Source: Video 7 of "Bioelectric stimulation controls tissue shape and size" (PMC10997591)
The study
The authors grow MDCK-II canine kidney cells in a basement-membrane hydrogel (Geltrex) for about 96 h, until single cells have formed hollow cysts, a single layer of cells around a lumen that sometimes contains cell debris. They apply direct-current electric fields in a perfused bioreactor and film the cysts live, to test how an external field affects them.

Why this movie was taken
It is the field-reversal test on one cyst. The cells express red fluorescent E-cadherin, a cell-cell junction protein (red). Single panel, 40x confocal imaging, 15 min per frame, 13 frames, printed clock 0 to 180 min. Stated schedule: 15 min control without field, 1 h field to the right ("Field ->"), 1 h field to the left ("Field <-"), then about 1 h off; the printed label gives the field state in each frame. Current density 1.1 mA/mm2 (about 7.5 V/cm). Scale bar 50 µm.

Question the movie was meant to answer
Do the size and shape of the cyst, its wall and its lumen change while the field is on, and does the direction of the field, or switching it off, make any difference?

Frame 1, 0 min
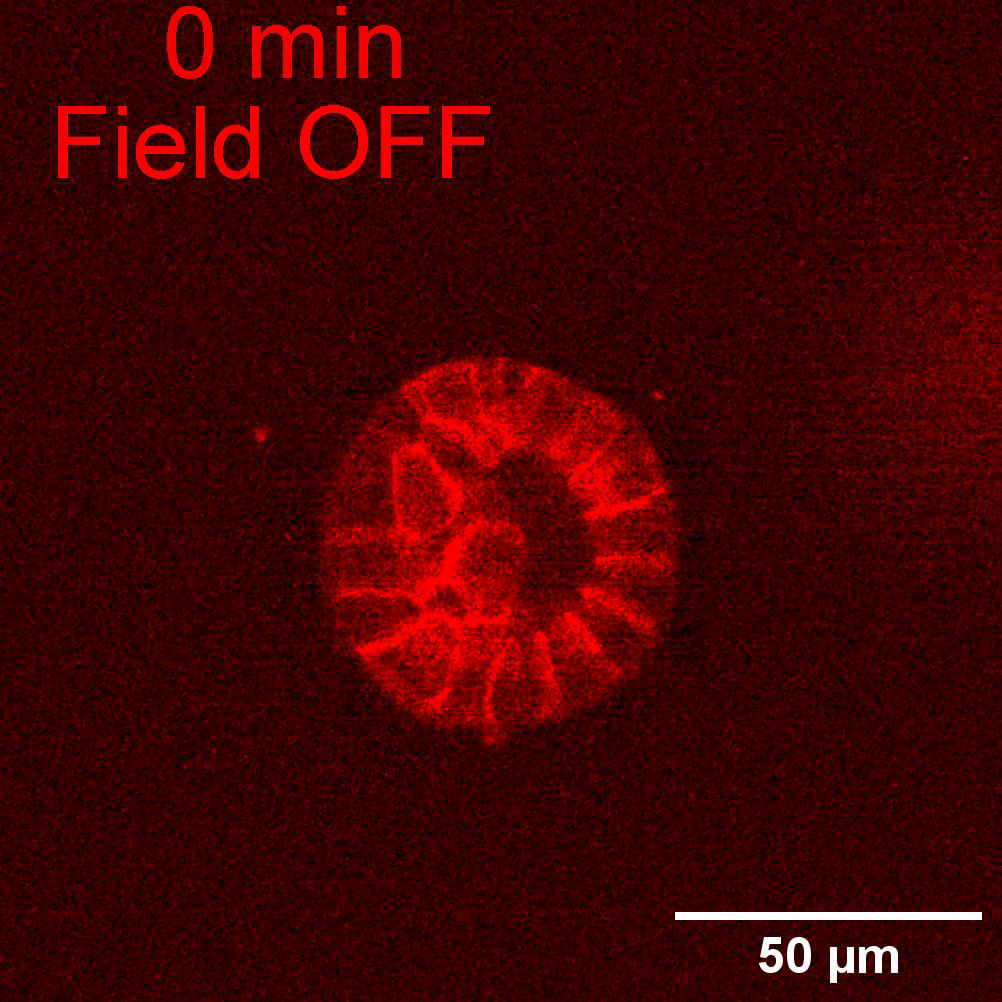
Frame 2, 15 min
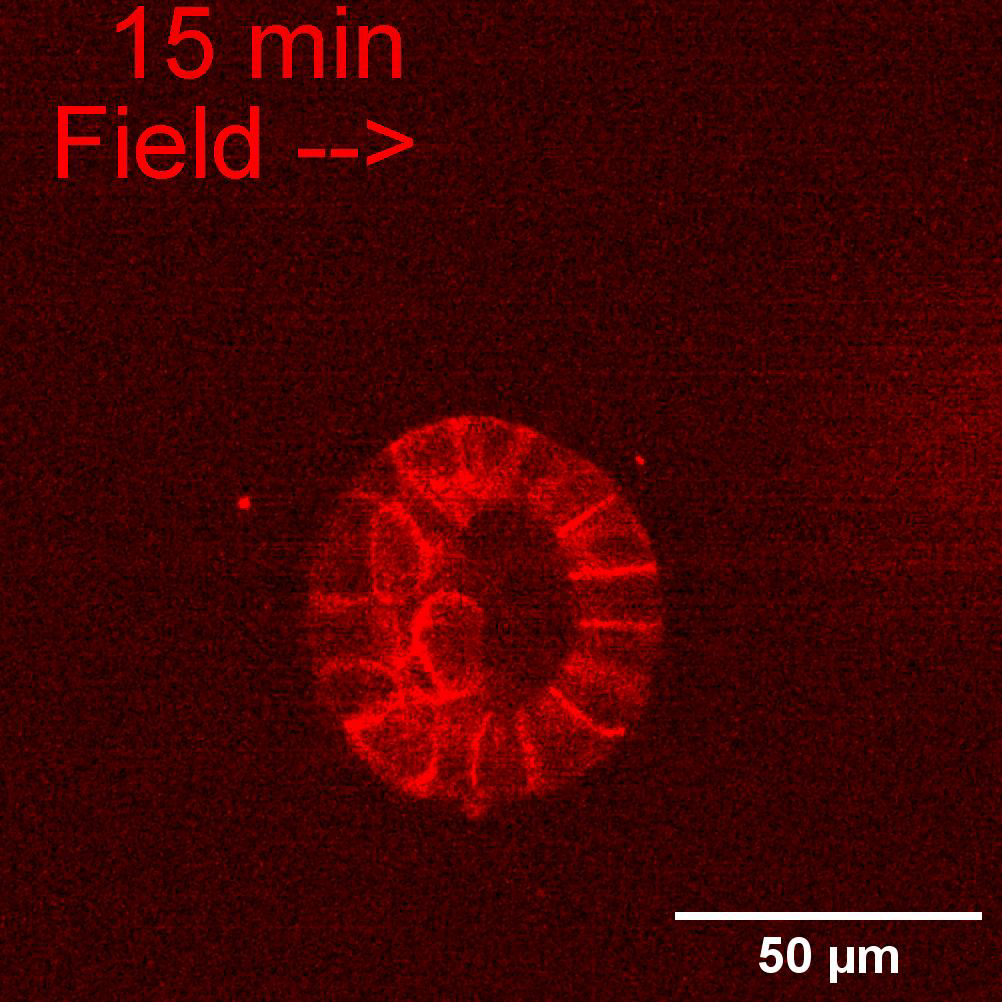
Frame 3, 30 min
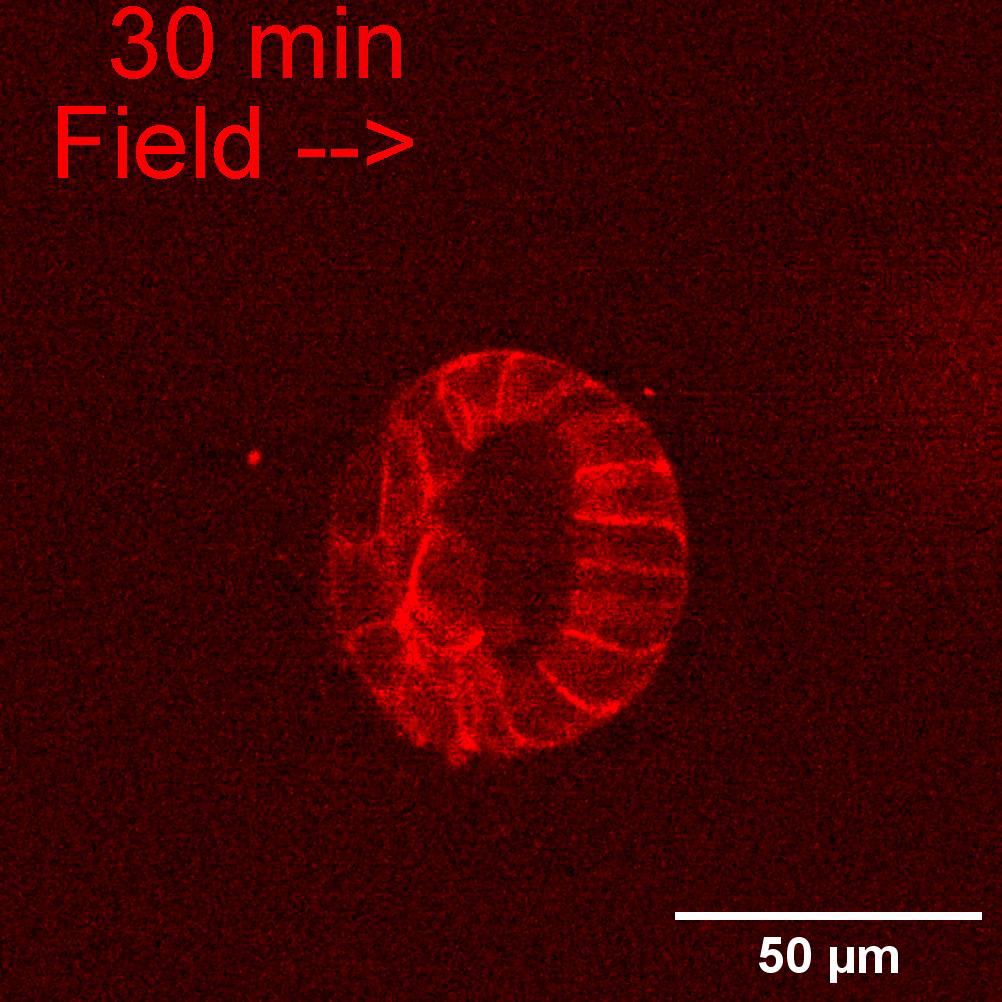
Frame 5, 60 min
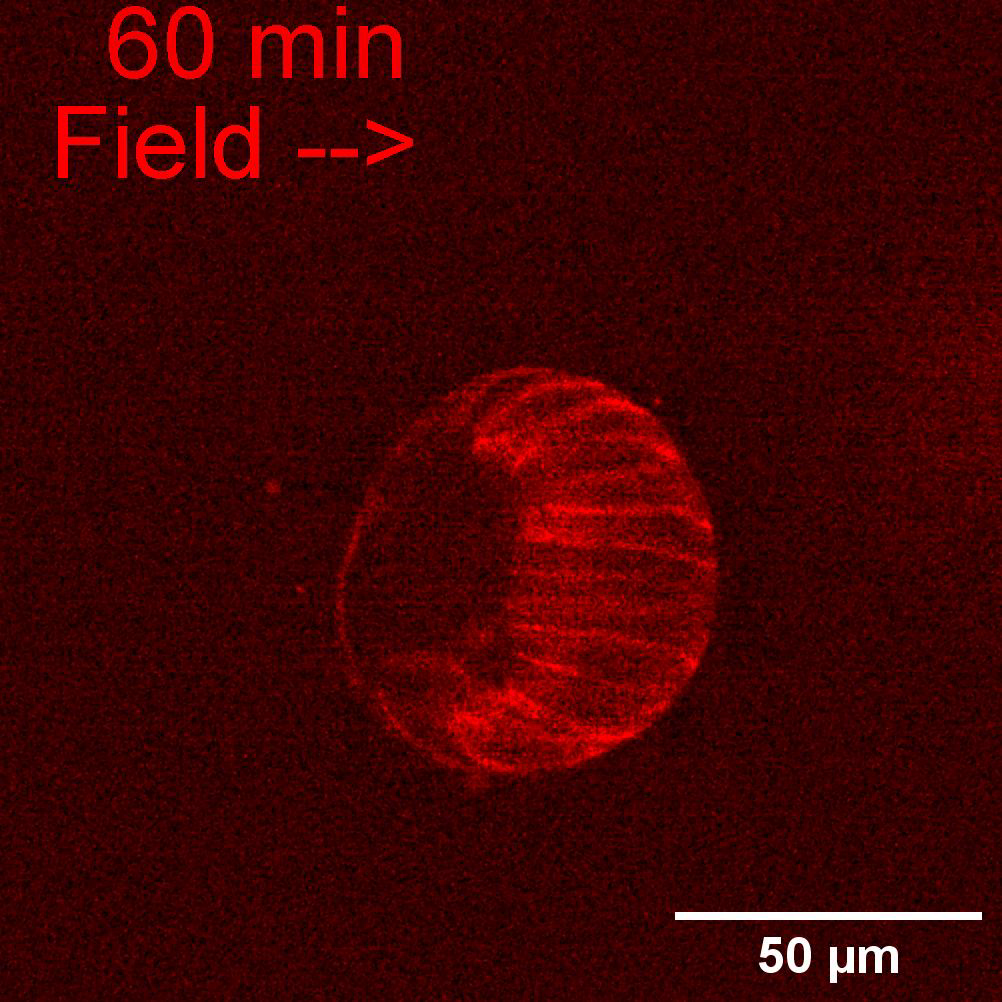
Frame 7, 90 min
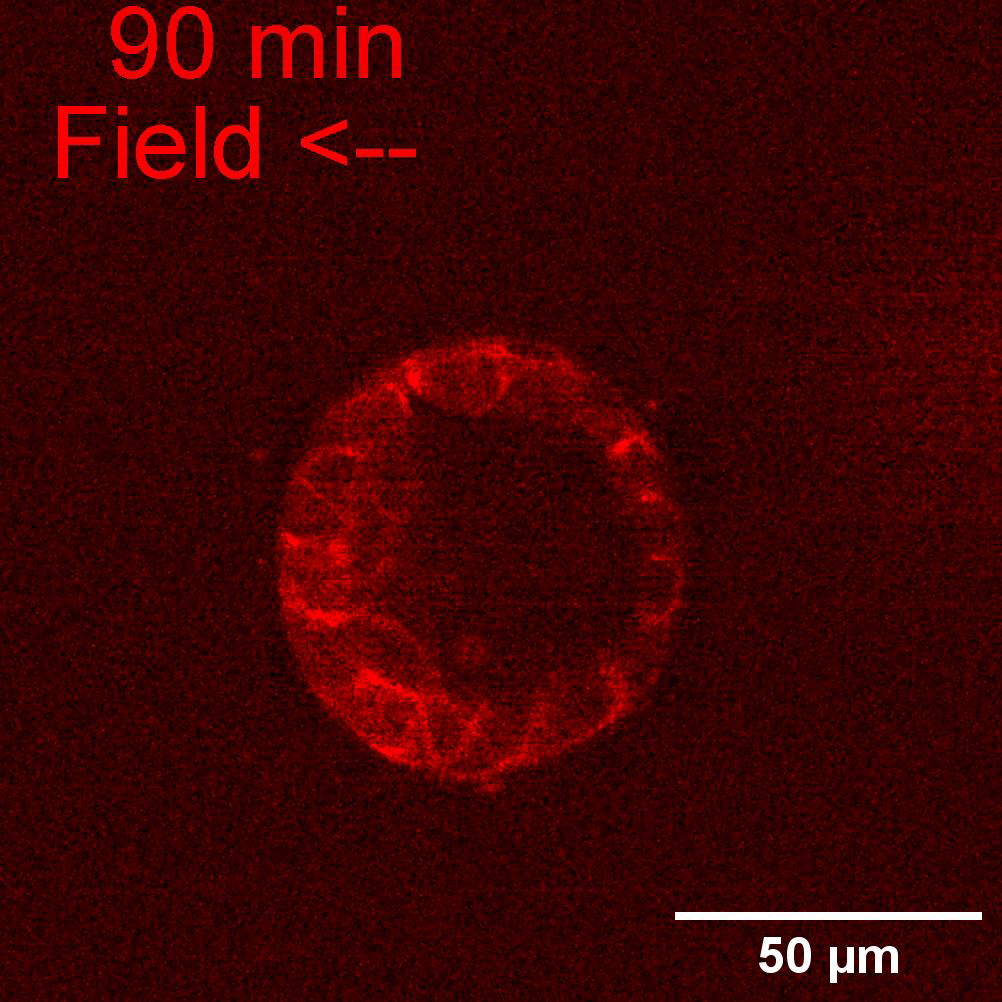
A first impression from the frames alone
Material at the basal surface appears to move against the arrow, as if cells pull matrix backward while sliding forward. Seen in frames: relative to one gel speck the bump moves about 5-6 µm opposite to the first arrow by 45 min, then returns to about its starting position after reversal (eye estimate). The line joining the two specks tilts from about 6° to about 12° during the first field, then falls to about 8° and 5°. Rigid rotation in that sense would move the bump the other way, so this looks like shear around the cyst. Inference: rearward traction on the matrix by cells crawling along both flanks would give this pattern and would support sliding over reshaping in place. Electrophoretic or electro-osmotic displacement of charged gel past the cyst would look similar.

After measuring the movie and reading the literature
Material around one cyst shifts against cell movement
In one hollow kidney-cell cyst, a bump on the outer surface and two specks in the nearby gel shift around the cyst against the direction in which an electric field drives the cells, and swing back when the field is reversed; whether the cells pull the gel is untested.

First, what is missing. No fixed cyst, adhesion block or dense bead field exists in these files, and the drug-reversed cyst (Movie 12) could not be tracked. The one other movie with usable gel specks, Movie 8, went mostly against rearward gel motion. So the movement below is seen, but its cause is untested.

In this movie a kidney-cell cyst meets a field to the right, then to the left, then none. Its wall thickens on the cathode side each time, which the authors explain by cells crawling around the shell. The question is whether material just outside the cells goes the other way.

In this 1 cyst it does, for 3 of 3 well-tracked points. A bump on the lower surface shifts 5-7 µm against the first arrow relative to either of two gel specks, and returns after reversal. The line joining the specks tilts from about 6 to 12.6 degrees and falls back to about 5. Seen from the cyst centre, the points slip rearward by 5.5, 8.0 and 15.8 degrees at frame 4 and lie 3.7, 5.7 and 9.9 degrees the other way at frame 10. Because the upper points and the bump turn oppositely, drift or rotation alone cannot explain it. Two faint specks agree, one with uncertain identity.

Some results fit poorly. In frame 6 the bump seems already back while the wall is still thick on the right, though it is blurred there. With the field off the bump angle first rises to 14 degrees. One speck crosses the midline.

Crawling cells pulling matrix backward is my leading explanation, at about 45%. Cyst-free gels showed no biased deformation, and nothing snaps back at switch-off, so a purely electrical push is less likely. The main rival, at about 30%, is a cyst shifting past passive gel. In Movie 8 surface features slide rearward by 5-8 degrees on the flanks, but the cyst moves 2.6 µm forward, which accounts for most of this, and near specks mostly follow it. Translation past still gel does not explain the relative shifts in the main movie.

The source paper reports crawling and reversal; in what I read it does not report counter-motion around a cyst. The other paper I opened describes roughly radial inward pulling around spheroids. Since rearward pull under crawling cells is a known principle, this is at most a new case of a known kind, counted once. Beads around live, fixed and PI3K-inhibited cysts through a reversal would decide it: traction should follow the cells, an electrical push the field.

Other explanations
1. Cyst translation and shape change past an otherwise passive gel, about 30%. For: the centre shifts 3-5 µm relative to the specks here, and 2.6 µm relative to far gel in Movie 8, where it explains most apparent slip. Against: pure translation past still gel predicts equal shifts of all three points; they differ by several µm. A hand estimate, not run, of gel flow around a moving sphere gives too little vertical speck motion. A similar hand estimate for a simple crawling sphere also falls short, so neither simple model is confirmed.

2. Electrokinetic displacement of gel, about 10%. For: the anode-ward sense suits negatively charged gel, and most of the response comes within one 15 min frame. Against: cyst-free gel controls are flat apart from brief spikes (Supplementary Fig. 17); no snap-back at switch-off. Field concentrated beside a cyst was not part of that control.

3. The bump is a changing cell process, or focus sampling differs between frames, about 12%. For: bump indistinct in frame 6 and weak in 5, 9, 10. Against: the speck line tilts and returns without using the bump.

4. Rigid rotation alone, under 3%: upper points and bump turn oppositely. A rotation component is not excluded.

5. Stage drift: excluded, as all measures are relative.

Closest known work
Nearest opened: PMC10997591 (source). Same cells, gel, field and reversal; cells slide to the cathode; cyst-free gel shows no biased deformation. What is left as new: opposite, reversible shift of 3 points outside 1 cyst.

PMC7192581 (opened, keyword passages): matrix deformation around tumour spheroids, approximately radial and inward; no passage matched 'electric'. Shared: spheroid-driven matrix deformation. Different: no field, no reversing shear.

PMC3316584 (not opened; abstract): beads around single invading cells in 3D.

PMC10925272 and PMC10896364 (not opened): models of monolayer electrotaxis.

Rearward pull under crawling cells is established knowledge.

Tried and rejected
A global threshold failed (the mask filled the frame) and was replaced by a per-frame threshold and ellipse fit. Stage drift and rigid rotation alone were rejected. Focus change alone is unlikely but not fully excluded for the bump. Movie 12 as a sign-reversal test: not measurable. Movie 8 dense tracking: far gel worked, staying mostly within about 0.5 µm, but near-flank tracks average only 0.7-1.9 per step, and the near-gel result went mostly against the reading. Flow models were estimated by hand only.

